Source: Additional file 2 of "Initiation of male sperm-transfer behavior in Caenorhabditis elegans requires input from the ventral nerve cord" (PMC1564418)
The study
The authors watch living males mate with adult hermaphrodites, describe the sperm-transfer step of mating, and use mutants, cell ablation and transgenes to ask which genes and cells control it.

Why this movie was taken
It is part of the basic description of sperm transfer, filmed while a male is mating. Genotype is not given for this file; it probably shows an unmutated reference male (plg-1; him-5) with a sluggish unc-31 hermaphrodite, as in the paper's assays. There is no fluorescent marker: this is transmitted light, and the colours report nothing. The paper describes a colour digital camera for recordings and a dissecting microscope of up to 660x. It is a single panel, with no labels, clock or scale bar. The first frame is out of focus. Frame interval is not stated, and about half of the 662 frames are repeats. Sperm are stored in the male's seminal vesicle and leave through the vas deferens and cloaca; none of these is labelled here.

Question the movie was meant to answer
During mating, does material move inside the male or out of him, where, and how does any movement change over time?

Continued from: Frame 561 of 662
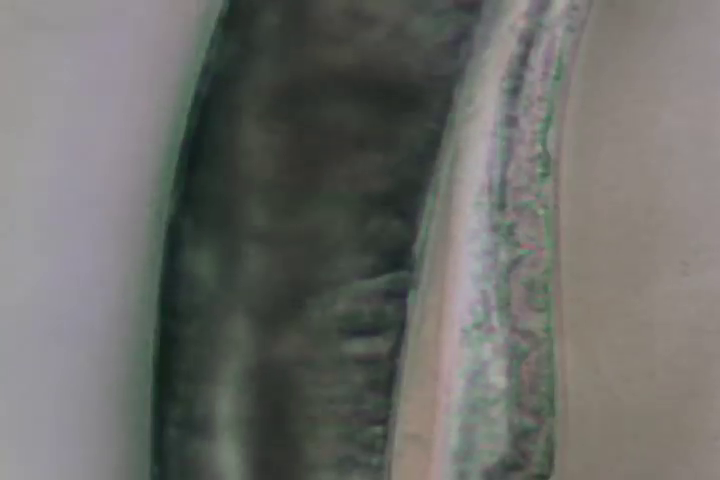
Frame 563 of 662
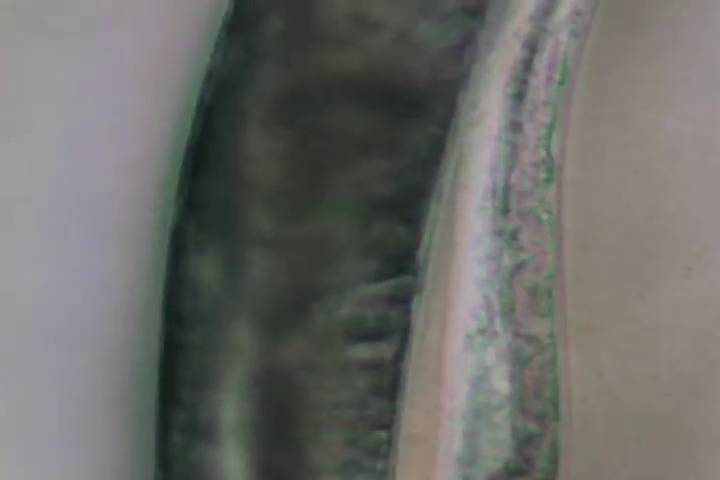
The male's duct contents do not visibly advance over this very short interval. The pair slides slightly through the field as a unit. The notch in the presumed gut border, the granular edge of the presumed vas deferens beside it and the fold at the hermaphrodite's body edge shift by about the same small amount. The pale, rounded patches in the broader duct toward his head move with them and keep their arrangement, so none is being pushed toward the cloaca.

The gut's beaded borders also keep their shape, giving no sign of a contraction squeezing the neighbouring duct. Stillness over two neighbouring frames fits spermatids held back by a closed valve or a lack of pressure, but equally fits stationary duct cells, and slow flow could be missed. The contact stays out of view, so release into the hermaphrodite cannot be judged.

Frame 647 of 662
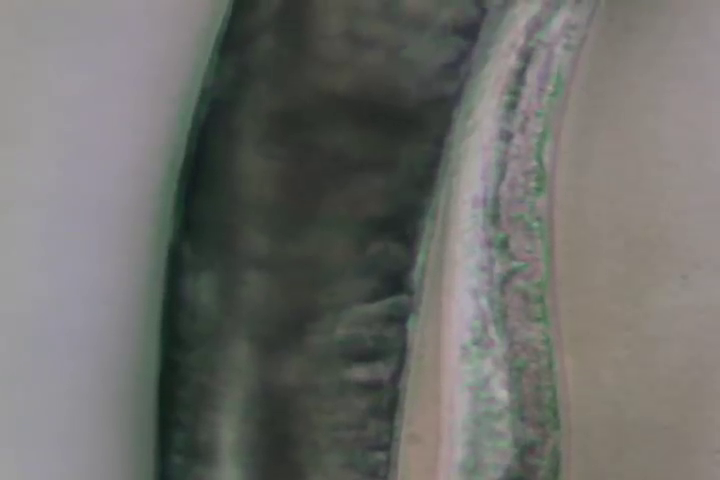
The male's duct contents move tailward in two small episodes, and later the two animals slip slightly past each other. From about frame 565 to 585 a dark grain beside the presumed gut creeps a short way toward the cloaca, farther than the gut next to it, and then stops. Around frames 611 to 630, specks change at successive places nearer the tail, and the duct beside the end of the gut looks grainier afterwards. This is probably a quick, thin pulse of contents, but the specks are too small to follow singly, and his body is moving at the time.

The hermaphrodite's body-edge fold and the pale folds beneath it shift toward the male's head more than his gut notch does, while loose debris stays put, mostly after frame 603. She has probably made a small crawl or bend, since even a sluggish partner moves a little. The tail end of his gut at first shifts with her while its headward part lags, so his gut shortens slightly. That suggests his tail is still attached, although the contact is out of view.

The broader duct toward his head keeps its pale, rounded patches, so waiting spermatids, globules or resident duct cells all remain possible.

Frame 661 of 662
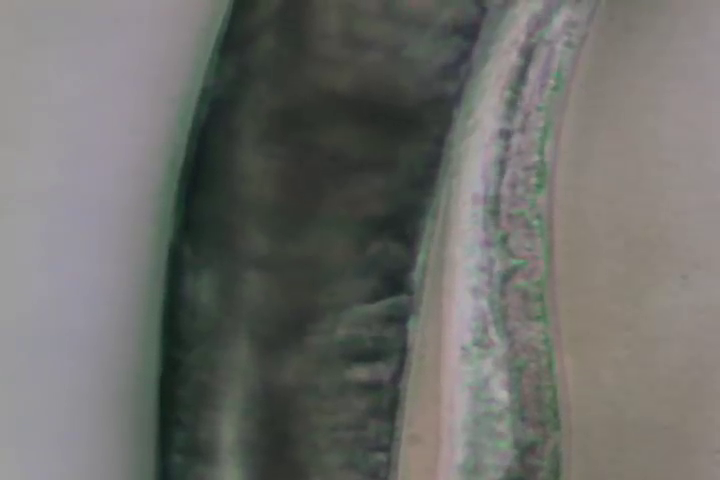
The male's visible duct contents are at rest as the movie ends. The notch in his presumed gut border, the granular edge of the presumed vas deferens beside it and the pale, rounded patches toward his head all keep their arrangement. The hermaphrodite's folds now hold nearly level with his notch, so the small slip between the two animals has stopped. Focus is nearly constant here, making the lack of a moving front convincing, although slow flow could be missed over so few frames. The gut eases very slightly toward the tail, as if relaxing after the slip, with no travelling contraction.

The patches could be remaining spermatids held back by a closed valve or lack of pressure, secreted globules, or resident duct cells. Flow has thus fallen from the dense mass that ran through the duct up to about frame 110, through the looser stream before frame 309, to short creeps and stops. With the contact out of view, release from the cloaca cannot be judged now, and this rest may be another pause or the end of transfer.

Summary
A male *C. elegans* must anchor his tail at the vulva, then move stored spermatids from the seminal vesicle through the vas deferens and cloaca into the hermaphrodite. The pair is recognisable by frame 7, the male's tail tapering against her mid-body. His hold looks steady until the contact leaves view between frames 509 and 561. A dark bar there is probably the spicules, but insertion is never resolved.

Sperm move early. At frame 29 a granular mass with a distinct edge fills the headward part of the presumed vas deferens. It then advances at a nearly steady pace past the fixed gut, quickens after about frame 85 and reaches the tail end of the gut by about 99. The duct clears by about 117, while the gut bunches up and relaxes. A looser stream of grains runs tailward between 225 and 309. Later movement is sparse: one grain at about 375 to 390, a slowing creep at 469 to 505, another at 565 to 585, and probably a thin pulse at 611 to 630. The contents rest at the end. With no known frame interval and many repeats, real durations cannot be given.

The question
Yes, material moves inside the male, along the presumed vas deferens and toward the cloaca. The movement is staged: a dense mass (29 to about 110), a dilute stream (225 to 309), then short creeps that stop. Only thin, uncertain specks appear between 117 and 207, and 207 to 223 is too blurred to judge. Grains behind the front travel with it while the gut beside them stays put, so the first advance is not refocusing. Out of the male, nothing is resolved at the cloaca. The clearing of the duct implies release, but no grain is seen entering the uterus, and after about 529 the contact is out of view. The seminal vesicle and its valve are never identified, so the start of movement lies outside the movie. The granular material is probably spermatids, but seminal globules may be mixed in.

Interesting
1. Flow changes from a dense, quickening mass to a weak, stop-and-start trickle, while the male stays anchored for as long as the contact can be seen. Emptying the duct does not end the hold, so release and withdrawal may be separately controlled. In other work insertion normally lasts through a transfer of more than 30 seconds (PMC4103683), and seminal protein is delivered in successive steps with a pause (PMC3219595). Confidence is high for the first mass, moderate for the later flow. Film matings with labelled sperm and a differently labelled seminal protein to learn which material each pulse carries.

2. The presumed gut bunches beside the duct as the sperm mass quickens and clears (about 85 to 157), and again at about 325 to 389 with no dense mass passing. In other work intestinal shape changes and calcium rises accompany sperm movement (PMC5295609). A squeeze could help push sperm, or could simply follow body muscle contraction; the second episode shows that bunching alone does not produce bulk flow. Confidence is good for the bunching, low for its role. Image intestinal muscle calcium with labelled sperm, then silence that muscle during transfer.

3. Granular, rounded patches remain in the broader duct toward the head at the end (561 to 661). They could be sperm left behind, secreted globules or secretory cells. Confidence in their identity is low. Compare males before and after mating with sperm and vas deferens markers, and males lacking sperm.

